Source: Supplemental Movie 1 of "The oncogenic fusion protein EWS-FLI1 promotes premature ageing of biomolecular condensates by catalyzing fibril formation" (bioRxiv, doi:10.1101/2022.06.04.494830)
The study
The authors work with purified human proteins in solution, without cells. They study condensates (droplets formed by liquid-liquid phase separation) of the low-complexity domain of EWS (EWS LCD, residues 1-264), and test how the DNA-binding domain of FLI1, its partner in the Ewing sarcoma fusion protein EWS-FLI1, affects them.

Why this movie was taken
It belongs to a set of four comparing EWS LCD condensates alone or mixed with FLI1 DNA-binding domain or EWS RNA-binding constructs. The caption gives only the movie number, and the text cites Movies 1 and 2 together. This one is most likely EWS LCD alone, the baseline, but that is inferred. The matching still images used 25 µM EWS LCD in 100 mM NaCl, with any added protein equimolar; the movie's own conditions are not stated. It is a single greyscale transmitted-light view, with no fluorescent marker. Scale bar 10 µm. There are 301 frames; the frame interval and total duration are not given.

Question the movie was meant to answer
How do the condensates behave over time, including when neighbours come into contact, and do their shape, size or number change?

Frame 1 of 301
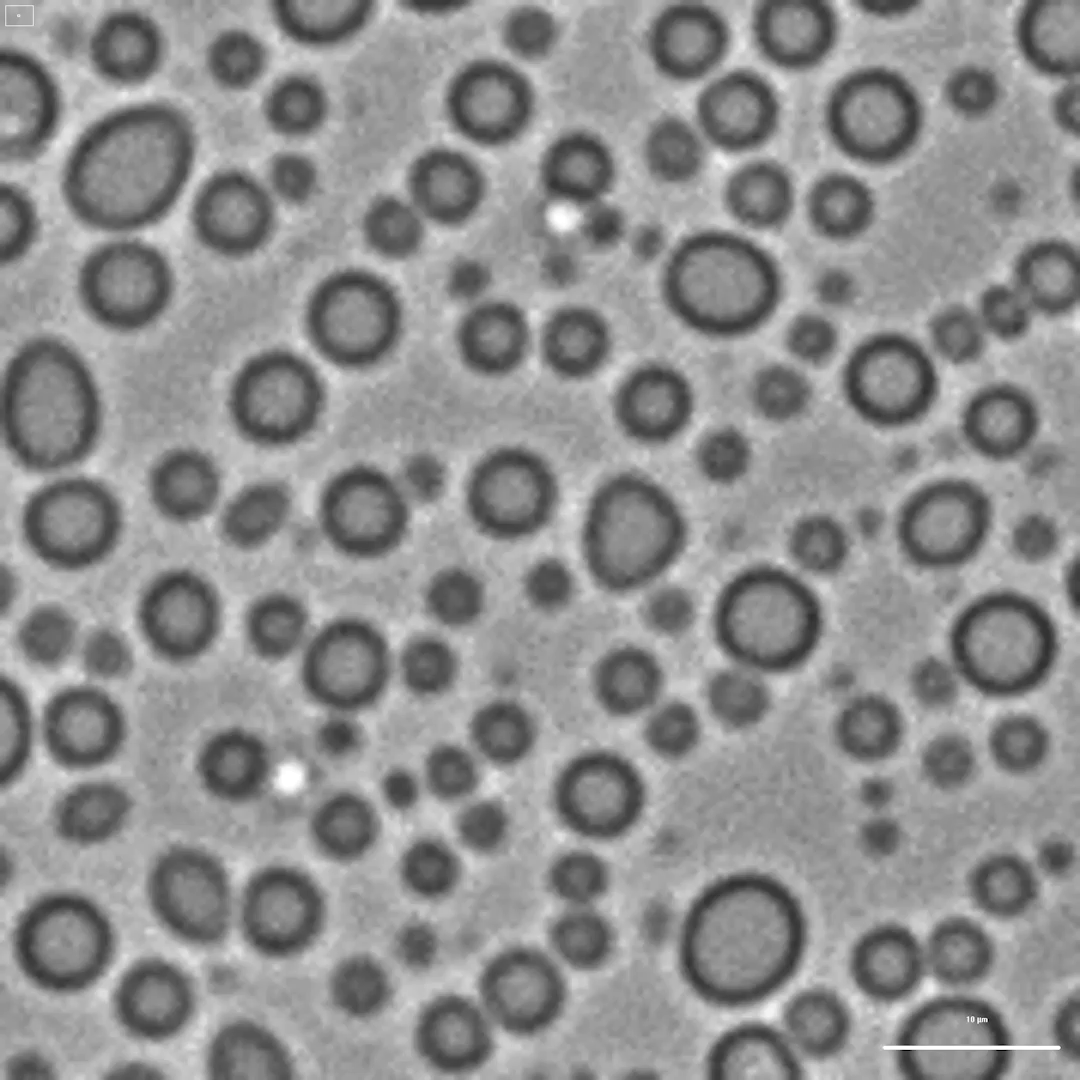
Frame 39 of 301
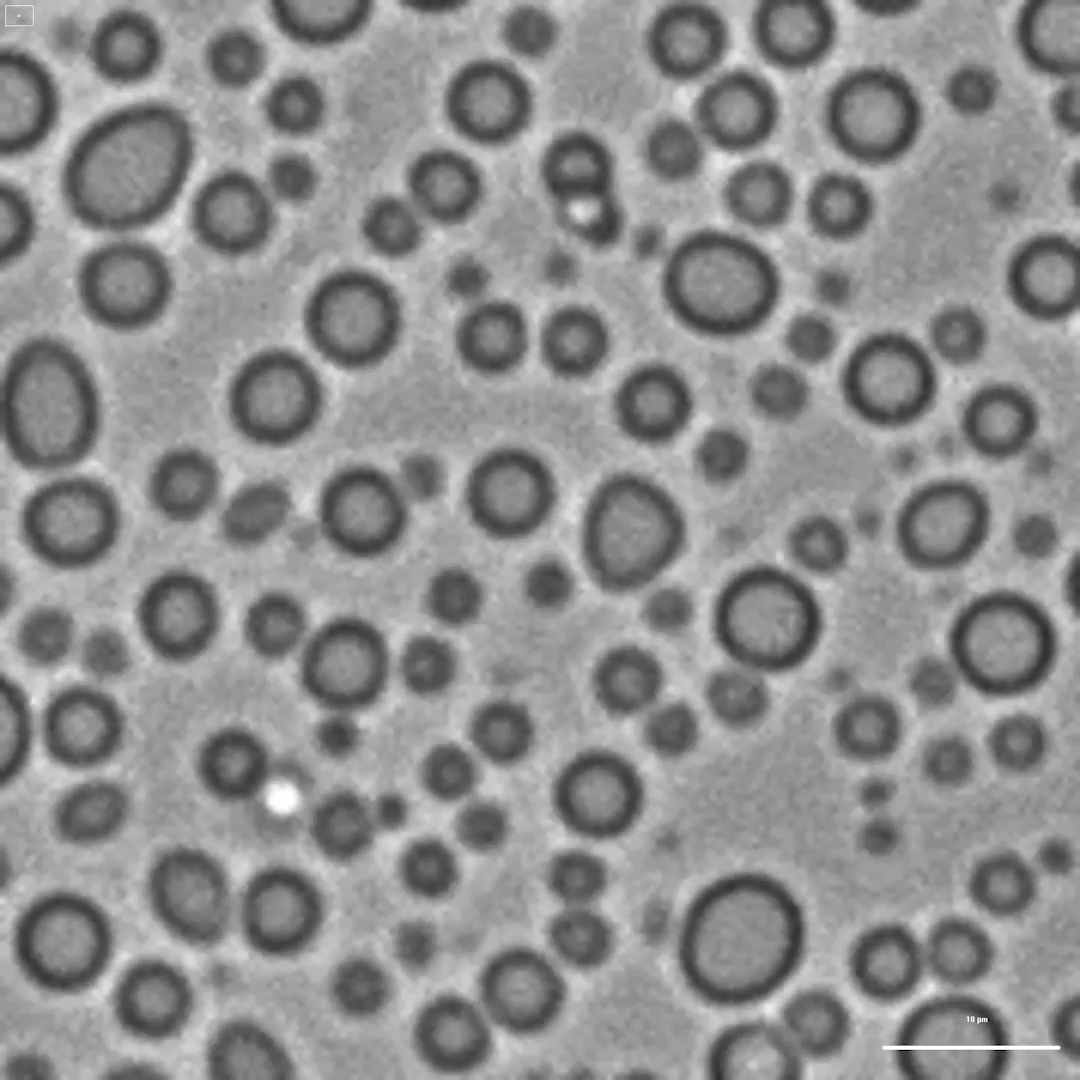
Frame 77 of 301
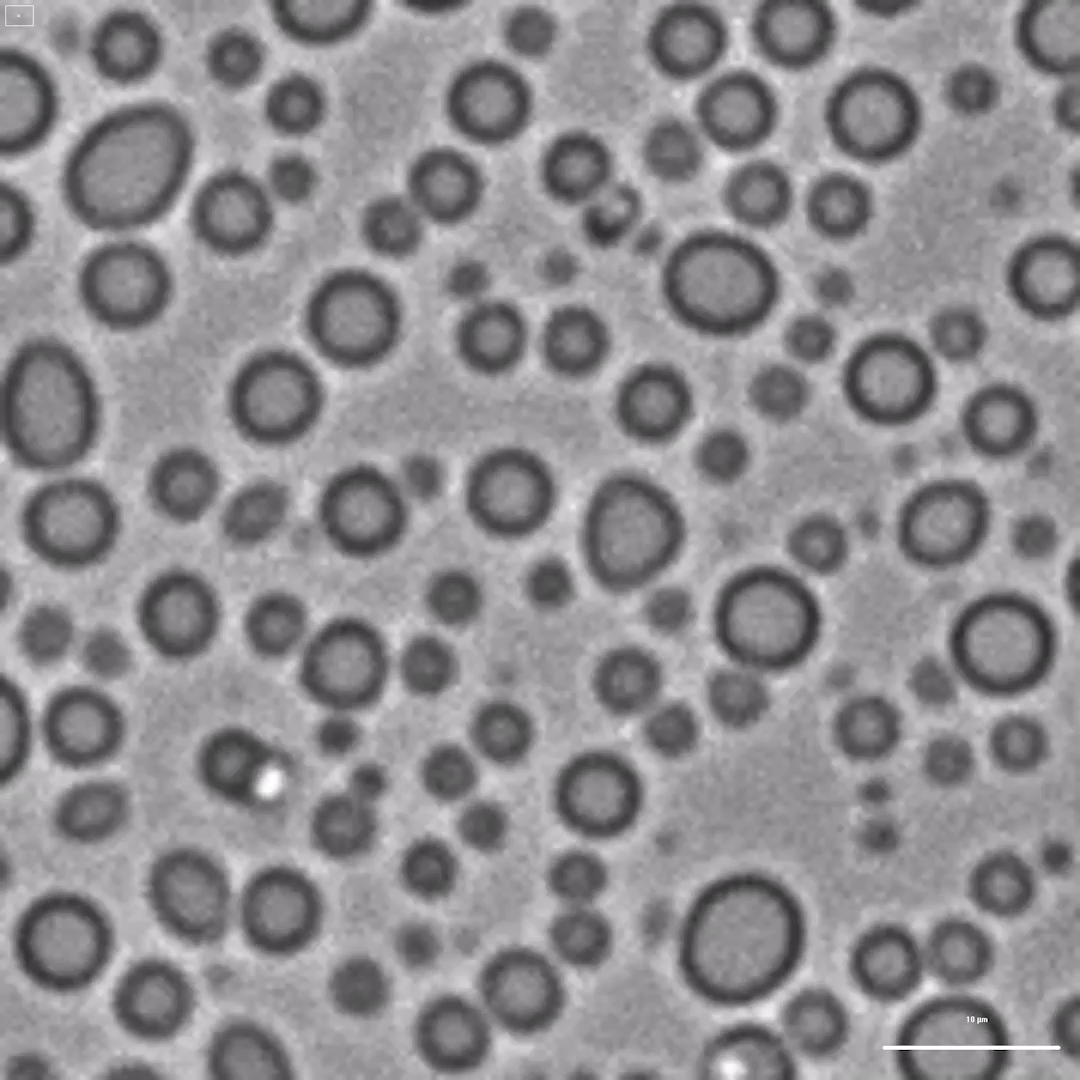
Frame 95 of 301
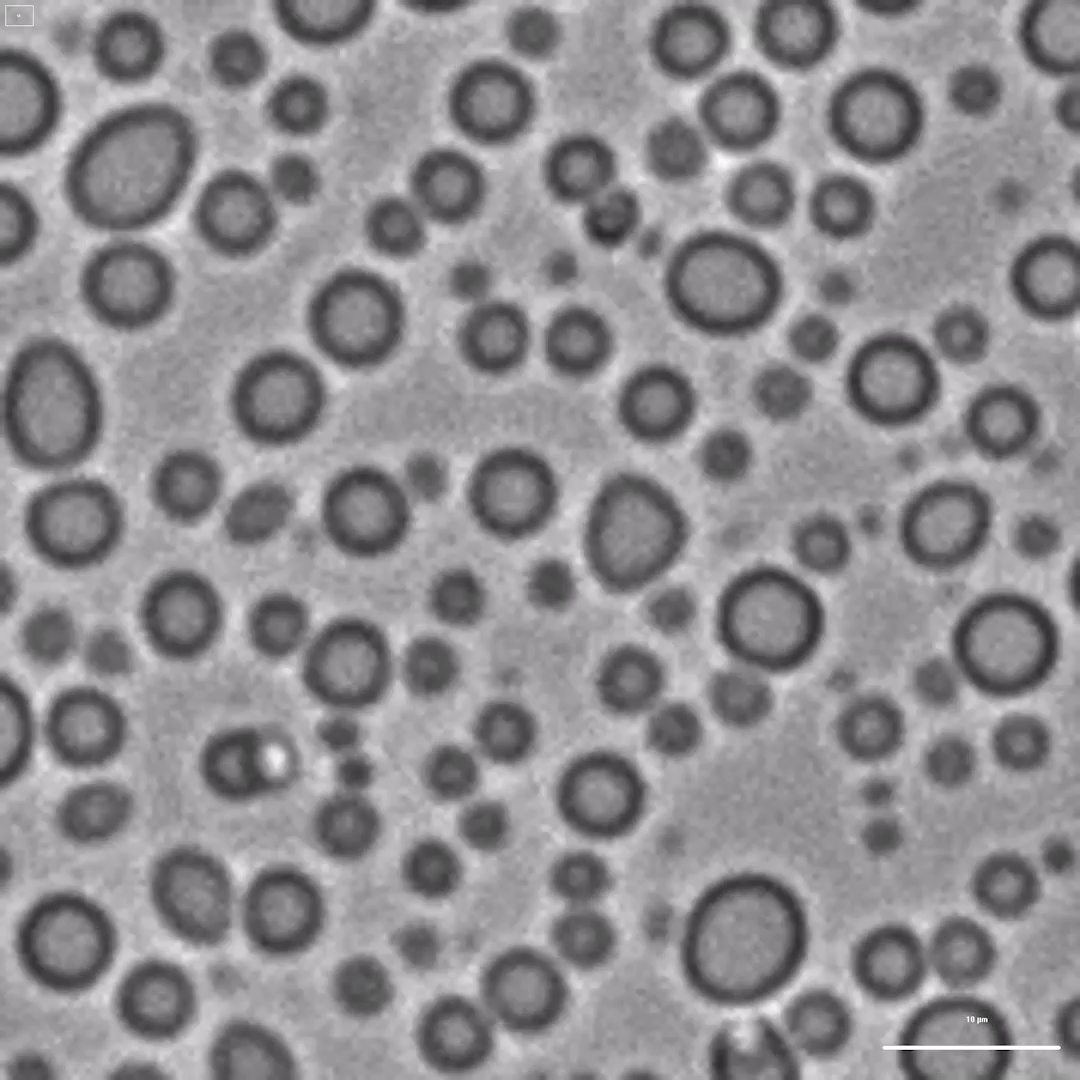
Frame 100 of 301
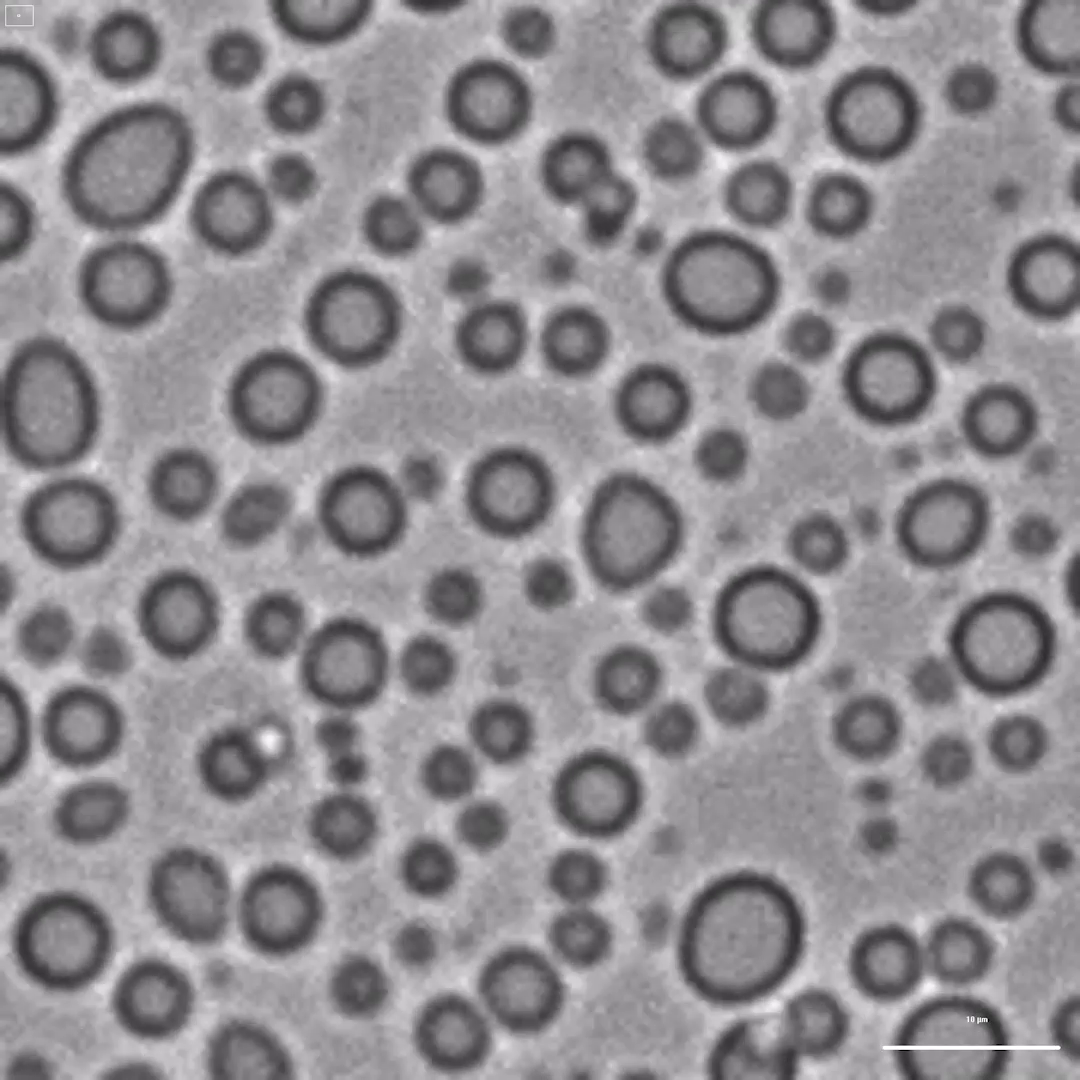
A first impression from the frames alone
A rider stays bound to one host for over 200 frames without fusing or leaving, despite open space around it. In the sampled frames the rider's centre stays within roughly 3.5 µm of the host's centre, fluctuating near tangency to about frame 69, then staying overlapped from 77 until fusion at 224. It slides around and over the host but never crosses the surrounding open buffer. The notes call this Brownian encounter with an intact film, but pure Brownian motion beside open space should allow escape. Inference: a short-range attraction may hold two droplets in a mobile, bound but unfused state, with a separate barrier to joining. Hydrodynamic slowing near glass or a short frame interval could also explain retention. It matters because attraction and fusion would then be separate steps in these condensates.

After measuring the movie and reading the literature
Droplet lingers on its neighbour before merging
One mobile protein droplet of six followed stayed against a single fixed neighbour, for 223 frames, before merging with it between two frames; random wandering explains this poorly, but one selected case cannot show that the droplets attract each other.

What cannot be settled comes first. Whether droplets attract needs height-resolved contact, a known frame interval, many isolated pairs and a salt series; none is available. The one population test, enrichment of mobile spots beside droplet edges, found none. And only 1 of 6 mobile droplets followed stayed with a single host.

That one case is real. In movie 1, which matches EWS LCD alone in Fig. 2a, a mobile droplet stays against a fixed neighbour through frame 223; by frame 224 there is one round droplet. The host grows from 2.00 to 2.18 µm in radius, as if it absorbed a droplet of about 1.35 µm. In the first 76 frames radial motion saturates while motion along the rim keeps growing: the rider slides but does not leave. The outlines overlap in projection well before frame 77, the onset the first reader gave.

The unknown frame interval can be bypassed, because the rider's own steps give its diffusion, 0.032 µm² per frame. With a solid host, free diffusion almost never stays within 3.7 µm for 222 frames (P 0.002 or less; 0.018-0.058 with a cruder obstacle map). If the rider may pass over the host, P is 0.023-0.055; the first 76 frames alone give about 0.03. The null is not trivially rejected: a small dark rider (P 0.07-0.59) and an open-field droplet in movie 3 (P 0.30) both pass it. A simulated well of about 3-5 kT would restore retention. But the case was chosen because it stayed, and correcting for the four riders in movie 1 leaves roughly 0.01-0.22 for the passable-host nulls.

The other five were not kept: the small dark rider and the upper and bottom riders in movie 1 moved on or among several neighbours, the movie 3 droplet met a host and left, and the movie 4 droplet changed neighbours before fusing. Touching without immediate fusion therefore recurs; capture by one host does not. The abrupt merging suggests that the wait precedes contact breaking rather than slow flow (inference). Mobile droplets also darken with time, even without a host, while fixed ones do not; settling or spreading may set the delay.

The paper uses the movie only to say that LCD condensates coalesce and those with FLI1 do not; Fig. 2 and Supplementary Fig. 8 are stills. Contact without fusion is known for FUS LC and in simulations. What remains is one suggestive pair.

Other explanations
1. Wall-slowed Brownian motion plus selection of the longest case, about 38%. For: P 0.023-0.055 with a passable host, 0.018-0.058 with a cruder obstacle map, enclosing-circle P 0.18 at D 0.02; an open-field droplet in movie 3 stays within 2.96 µm for 205 frames with no host holding it, free P 0.12. Against: radial plateau; solid-host nulls.
2. Fixed trap, tether or surface patch near the host, about 12%. For: always on the east side, but free sliding gives that with P 0.48-0.87, so it is not evidence. Against: it later ran to the north-east and over the host centre.
3. Settling or wetting as the whole cause, about 8%. For: mobile bright droplets darken over time while ten fixed ones barely change. Against: no lateral hold; the same darkening occurs without a host. It may set the fusion delay.
4. Focus drift, splice or tracking error, about 2%: checks argue against.

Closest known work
PMC8811844 (passages read), nearest: cold-formed FUS LC condensates, a sister FET low-complexity domain, stay liquid but show arrested coalescence with barriers between juxtaposed droplets. Same: touching droplets of a FET LCD that do not join. Differs: lasting arrest after cold formation. Left as new here: one EWS LCD droplet sliding on a single host for 223 frames and then fusing abruptly.
PMC11788481 (passages read): simulations where saturated stickers keep two touching clusters from fusing. Differs: no experiment with a mobile rider.
PMC11053090 (abstract only): coacervate surface charge and stability against coalescence. PMC8924231 (abstract only): maturation against coalescence in aged condensates.

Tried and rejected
East-side confinement as evidence of a tether: not distinguishable from free sliding. Focus drift as cause of darkening. Bright-spot tracking after about frame 103: jumps to other features, discarded. Silhouette fit unreliable below about 1 µm. Pooled MSD ratios across movies: contaminated by rim flicker, not used. Edge enrichment: none found, test not validated on a planted attraction. Small dark rider and open-field droplet as further cases of capture: both consistent with free diffusion, so rejected as repeats.

